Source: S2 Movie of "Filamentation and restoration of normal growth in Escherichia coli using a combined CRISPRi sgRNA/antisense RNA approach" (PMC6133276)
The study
The authors use plasmid-borne, inducible CRISPRi (dCas9 plus sgRNAs) to knock down ftsZ, a cell division gene, in E. coli BL21(DE3) pLysS, and test ways of reversing the knockdown, including antisense RNAs against the sgRNAs. They follow single cells in microfluidic traps.

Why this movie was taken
It shows the knockdown at the highest induction level used, 500 µM IPTG (induces the sgRNAs) and 107 nM aTc (induces dCas9), called 100%. Bacteria sit in shallow traps (200 µm long, 10-50 µm wide, 1 µm high) connected to channels supplying fresh medium, at 37°C. Images overlay bright field/phase contrast with two fluorescence channels: mVenus, aTc-inducible and encoded with dCas9 on the CRISPRi plasmid, and mRFP, constitutive on the anti-sgRNA plasmid. The overlay colours are not stated; green is probably mVenus. One field of view; printed clock hh:mm, 00:10 to 10:20, about 10 min per frame. Whether 00:00 is the moment of induction is not stated. Scale bar 20 µm.

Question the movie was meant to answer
What happens to the growth, division, shape, fluorescence and survival of individual bacteria over about 10 h of full induction?

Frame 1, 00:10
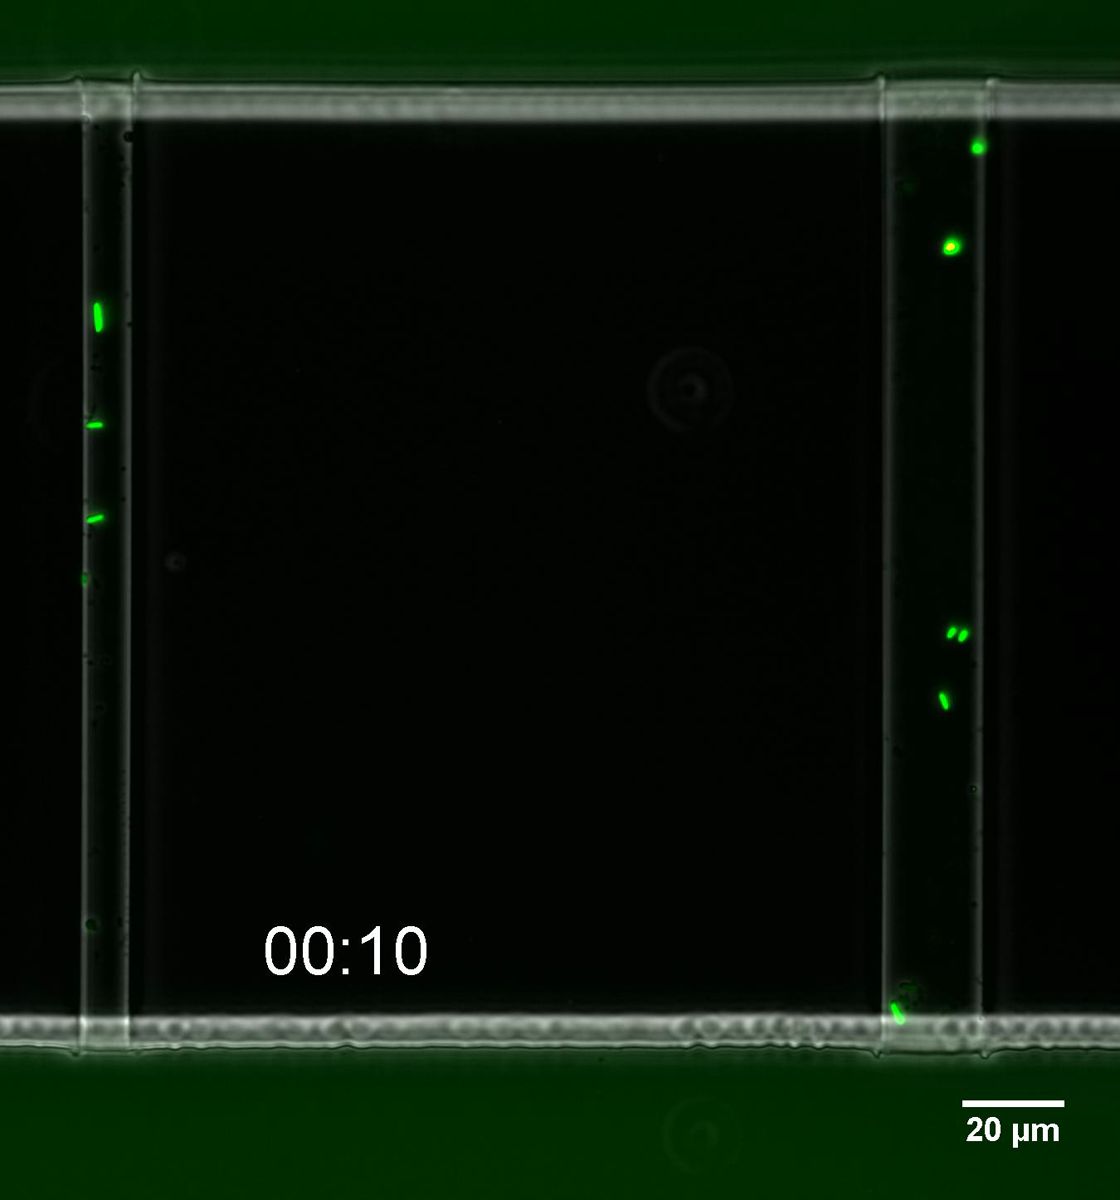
Each bacterium in these traps is a rod that normally elongates by inserting new wall along its sides, then divides when FtsZ polymerises into a ring at midcell and recruits the machinery that builds the septum. Here aTc switches on dCas9 and IPTG switches on the sgRNAs that guide it to ftsZ, where the complex should block transcription without cutting DNA. CRISPRi does not destroy existing FtsZ, so the protein must mainly be diluted by growth before rings fail. The experiment therefore asks whether growth can be uncoupled from division, and whether cells survive that, while fresh medium keeps nutrients and inducers supplied.

At present the population is sparse, with about ten cells across two traps, and most are short single rods of roughly 2–4 µm, close to normal E. coli size; one is nearer 6 µm. Two short cells lying side by side may be recent sisters, though their division was not filmed. The cells already glow with what is probably mVenus, so the aTc-responsive promoter appears active. In the study's uninduced film the cells show mRFP but no visible mVenus, so induction some time before this frame is likelier than leak, unless the display settings differ. That suggests dCas9 is present too, but does not show that ftsZ is silenced. One compact cell has a core that also emits in the mRFP channel, unlike its neighbours, whose mRFP is too dim to show here.

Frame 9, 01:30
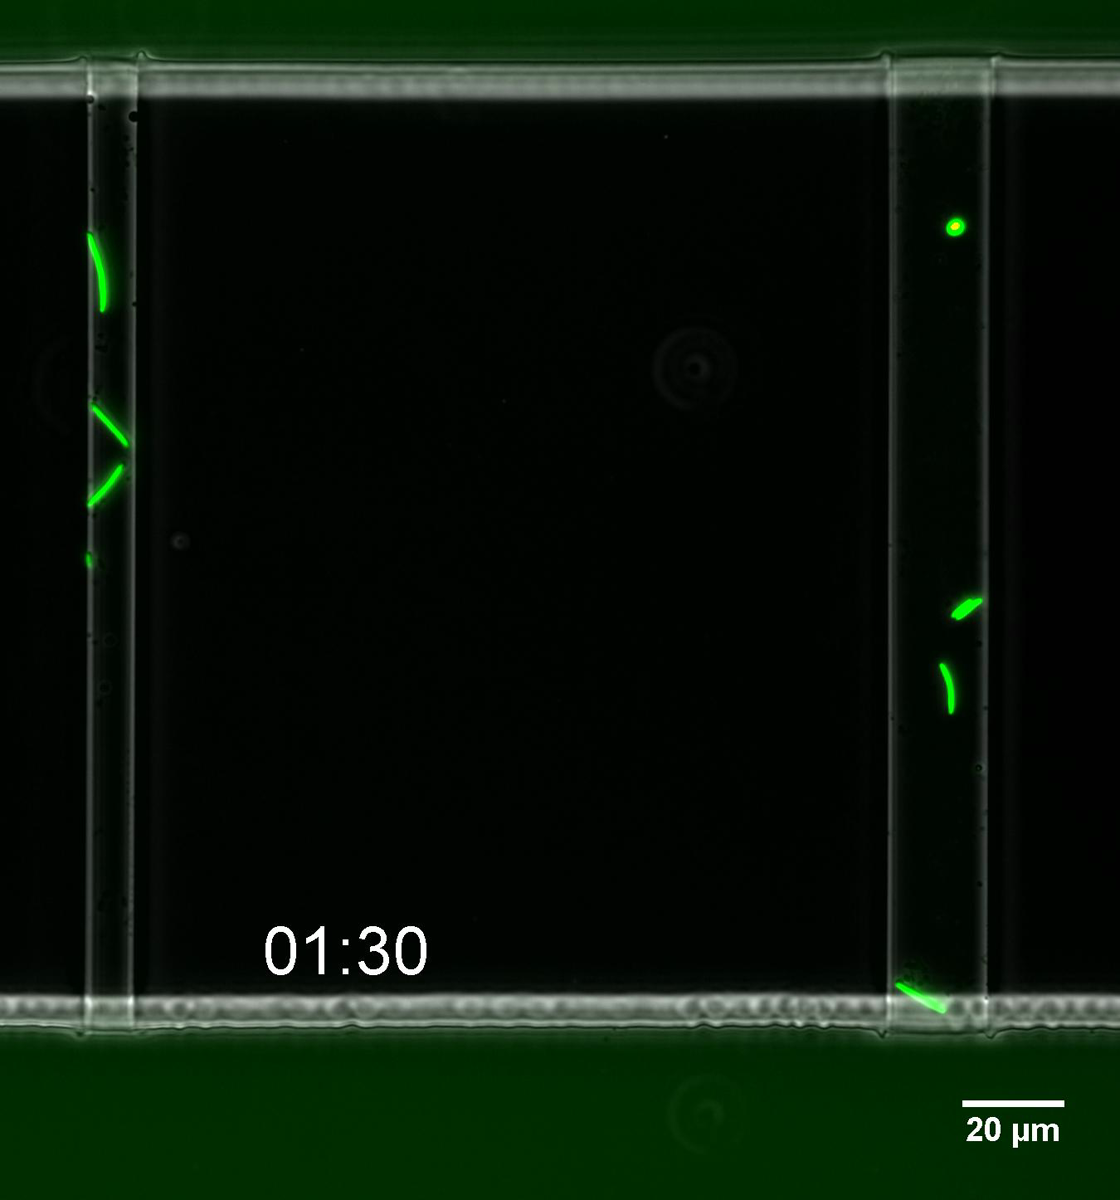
The bacteria are growing without dividing, the uncoupling expected once FtsZ becomes too scarce to build a division ring. Five tracked rods lengthen about 2.5- to 3-fold in 80 minutes, the longest from roughly 6 to 16 µm and the others from about 3–4 to 10–11 µm. None visibly splits. That is about one and a half mass doublings, enough for cells of normal size control to have divided at least once, so wall synthesis and metabolism clearly continue while septation does not. Uninduced bacteria filmed for the same study keep dividing into short rods in a similar trap, so trapping and imaging alone do not block septation. SOS arrest or dCas9 burden could still cause filaments, as no non-targeting sgRNA is shown.

The probable mVenus signal stays bright despite this growth, so synthesis is keeping up with dilution. The presumed sisters also enlarge, but lie pressed together, which hides their individual lengths. The compact cell with the yellowish core stays round, and a dim small cell barely grows; both may be damaged or dormant. One cell near a trap opening disappears within the first ten minutes, perhaps washed out.

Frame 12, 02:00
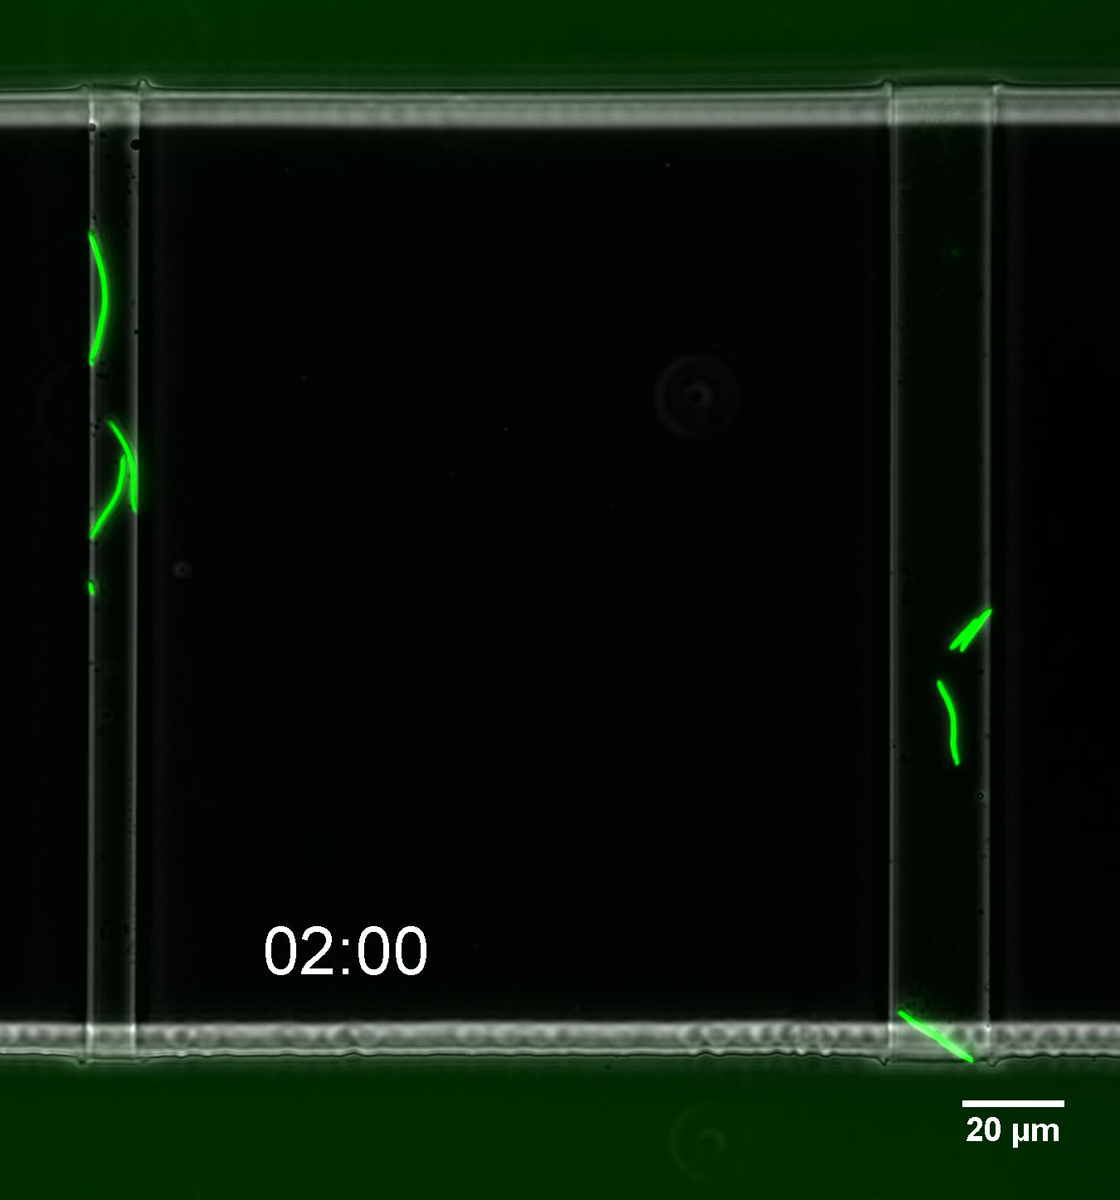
The five tracked filaments keep elongating, and faster than before: each grows about 1.6- to 1.8-fold in 30 minutes, a doubling time near 40 minutes, against nearly an hour earlier. The longest gains about 11 µm to reach 26 µm, while the others gain 7–8 µm to reach 16–18 µm. Gain roughly proportional to length fits wall insertion all along the sides. No septum or split appears, so the division block holds while biosynthesis runs well. The presumed sisters also lengthen and now splay at one end, confirming two cells.

In the narrow trap, two separate filaments meet end to end, then slide past each other and curve as growth pushes them against the walls.

The compact cell loses its bright signal between 01:50 and 02:00, leaving only a faint smudge in place. That suggests its envelope failed and its fluorescent protein escaped, rather than simple washout. It never elongated, so its probable lysis cannot be pinned on filamentation. The dim small cell remains stalled.

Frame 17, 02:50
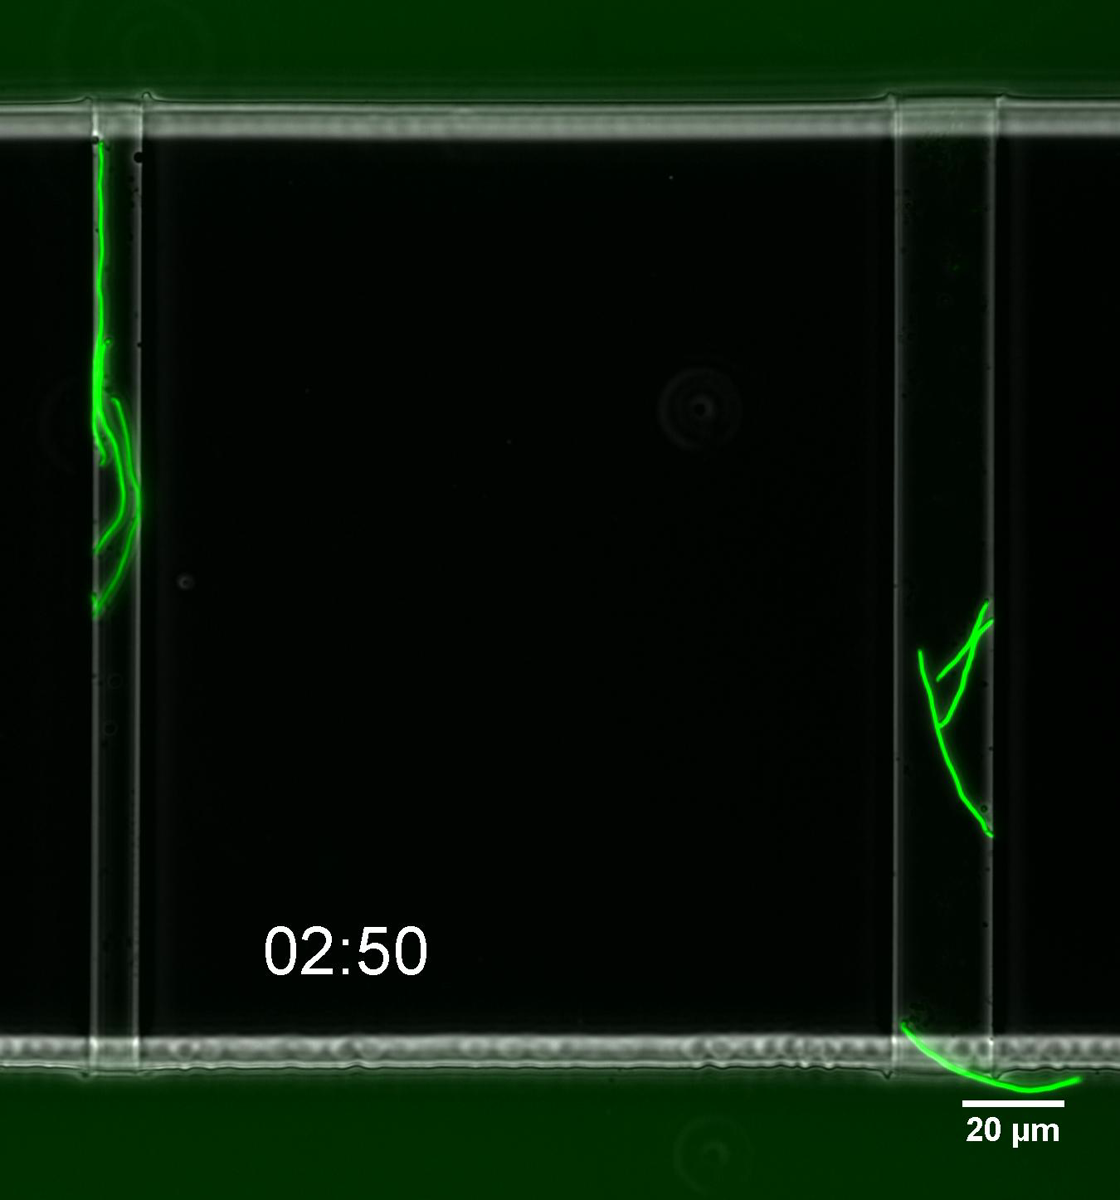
The filaments keep building wall and cytoplasm at a steady exponential pace without dividing, so the loss of septation has not yet limited growth. The longest rod goes from about 26 to roughly 60 µm in 50 minutes, and the two other clearly traceable ones from about 17 to 39 µm. The doubling time therefore stays near 40 minutes. Since the first frame these cells have lengthened roughly tenfold, enough mass for about three rounds of division, yet none visibly splits.

The presumed sisters cross into an X. One reaches about 26 µm, while only about 15 µm of the other can be traced because they overlap, so their growth rates cannot be compared yet.

Long cells are also flexible. Those in the narrow trap buckle and stack along the walls. The one at the wide trap's mouth extends into the supply channel and bends sideways, probably under flow. The two lower filaments in the narrow trap look dimmer, through dilution of probable mVenus or defocus. The stalled small cell still lies at the wall, now partly covered by a filament's tip.

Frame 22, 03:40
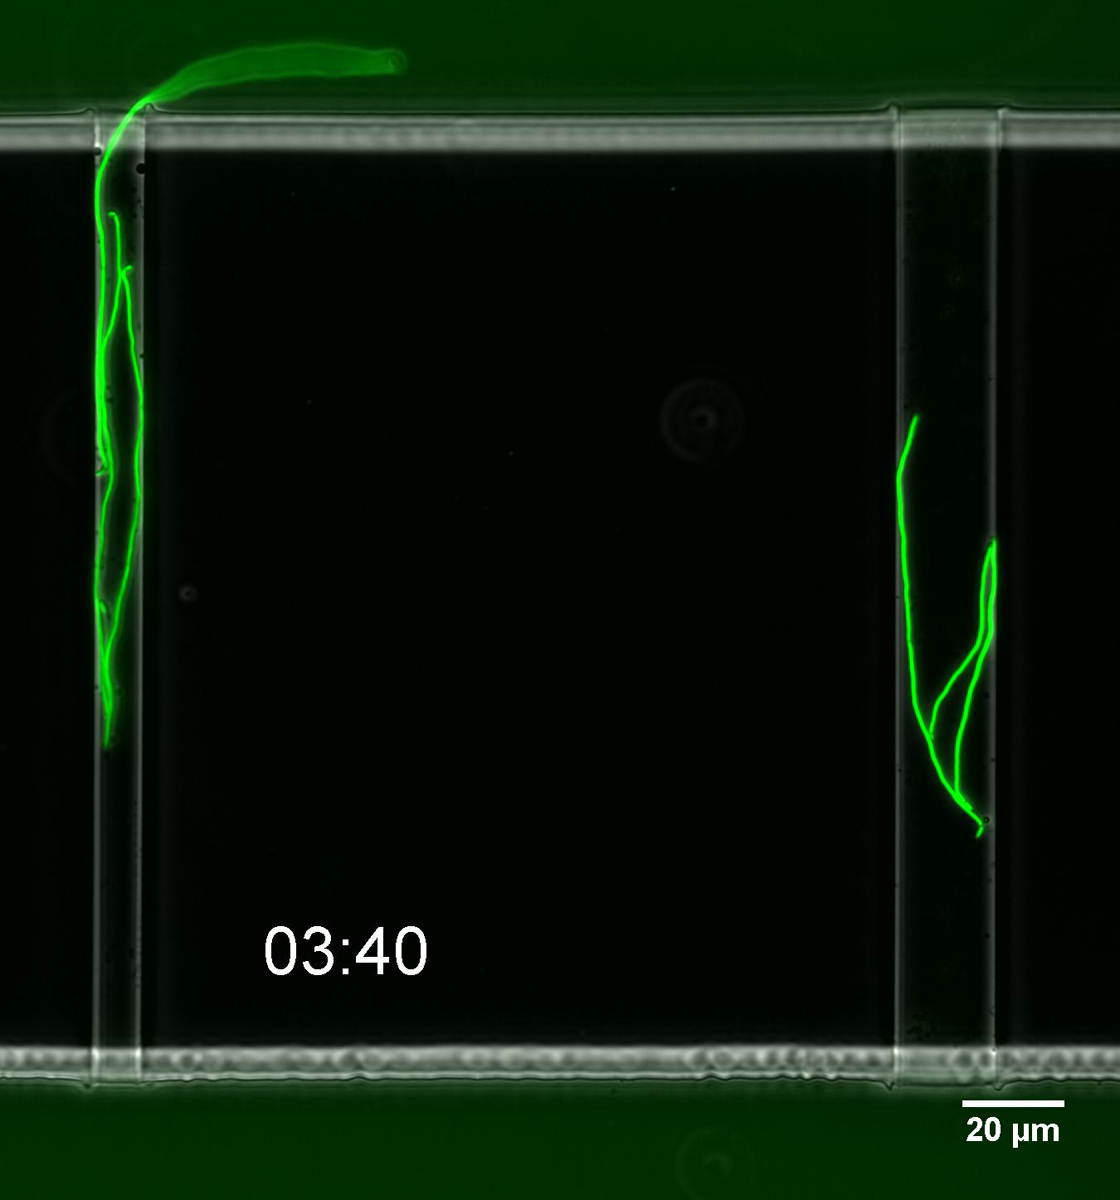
The filaments have more than doubled in length again and still release no daughters, so neither the ftsZ block nor biosynthesis has given way. The best-resolved one goes from about 39 to 86 µm in 50 minutes, a doubling time near 45 minutes. Both presumed sisters also lengthen, to about 40 and 50 µm. Growth is slightly slower than before at most, within the error of tracing bent cells.

Several filament ends now carry a sharply hinged tip about 2–3 µm long, already hinted at from 02:50. A long flexible cell could simply kink there, but the repeated position near the pole suggests a weak point in the wall, perhaps an unfinished septum begun while some FtsZ remained.

Without septation, a cell can outgrow its trap. The longest filament pushes into the supply channel from about 03:00 and bends downstream, reaching roughly 130 µm, with its inner tip hooked against the trap wall. Its broad, dim outer part is probably defocus or movement in the deeper channel rather than swelling. The filament at the wide trap's mouth vanishes between 02:50 and 03:00, most likely washed away, so its fate is unknown.

The lower narrow-trap filaments brighten again, favouring defocus over mVenus dilution. The stalled small cell is visible again beside them, still only about 3 µm long.

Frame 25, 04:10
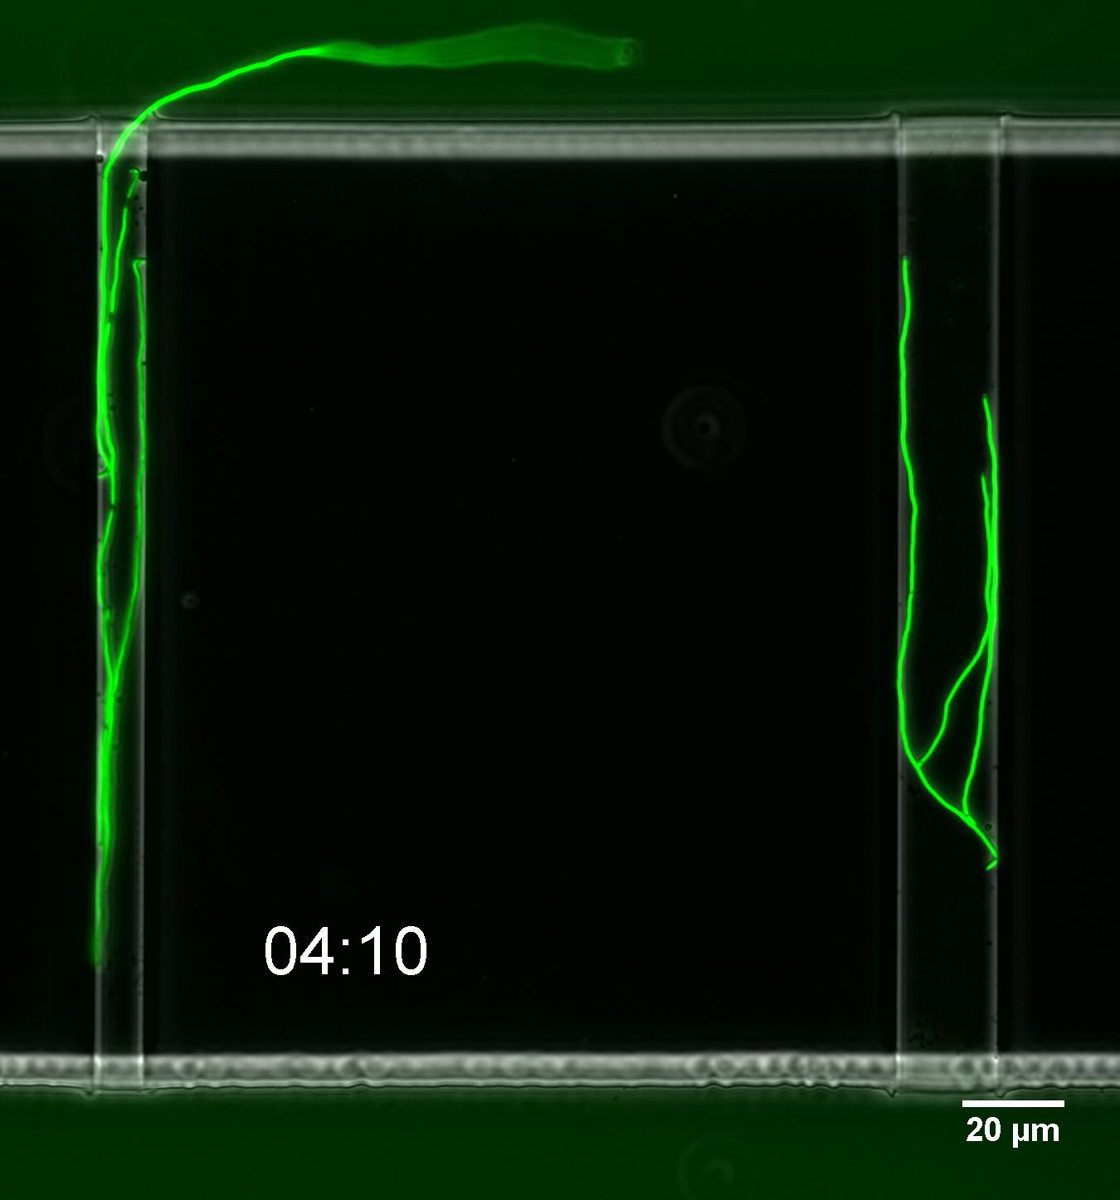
The filaments are still adding wall and cytoplasm, but perhaps more slowly, and one of them loses the continuity of its cytoplasm. The best-resolved cell grows from about 86 to 126 µm in 30 minutes and the presumed sisters together from about 90 to 143 µm, giving doubling times near 50–55 minutes. The longest cell, about 177 µm, is slower, doubling in roughly 70 minutes. Nutrients are not the obvious limit, as medium flows past; dCas9 burden or strain in very long cells are possible causes, and tracing error remains.

At 04:10 a narrow-trap filament shows at least three dark gaps in its probable mVenus signal, spread along its length, where it was continuous at 04:00. Several gaps opening within ten minutes look less like septa under construction than like cytoplasm drawing back from the wall as turgor falls, as in plasmolysis, when the inner membrane detaches from the wall (PMC3325977). Its neighbours share the medium and show no such gaps, so a leak in this one cell is a better guess than an osmotic change outside. Local breakage remains possible.

The best-resolved filament has a faint single notch near its middle from 04:00, a different, narrower mark that may be a partial septum. The longest cell's outer stretch is now partly sharp and narrow, supporting defocus rather than swelling.

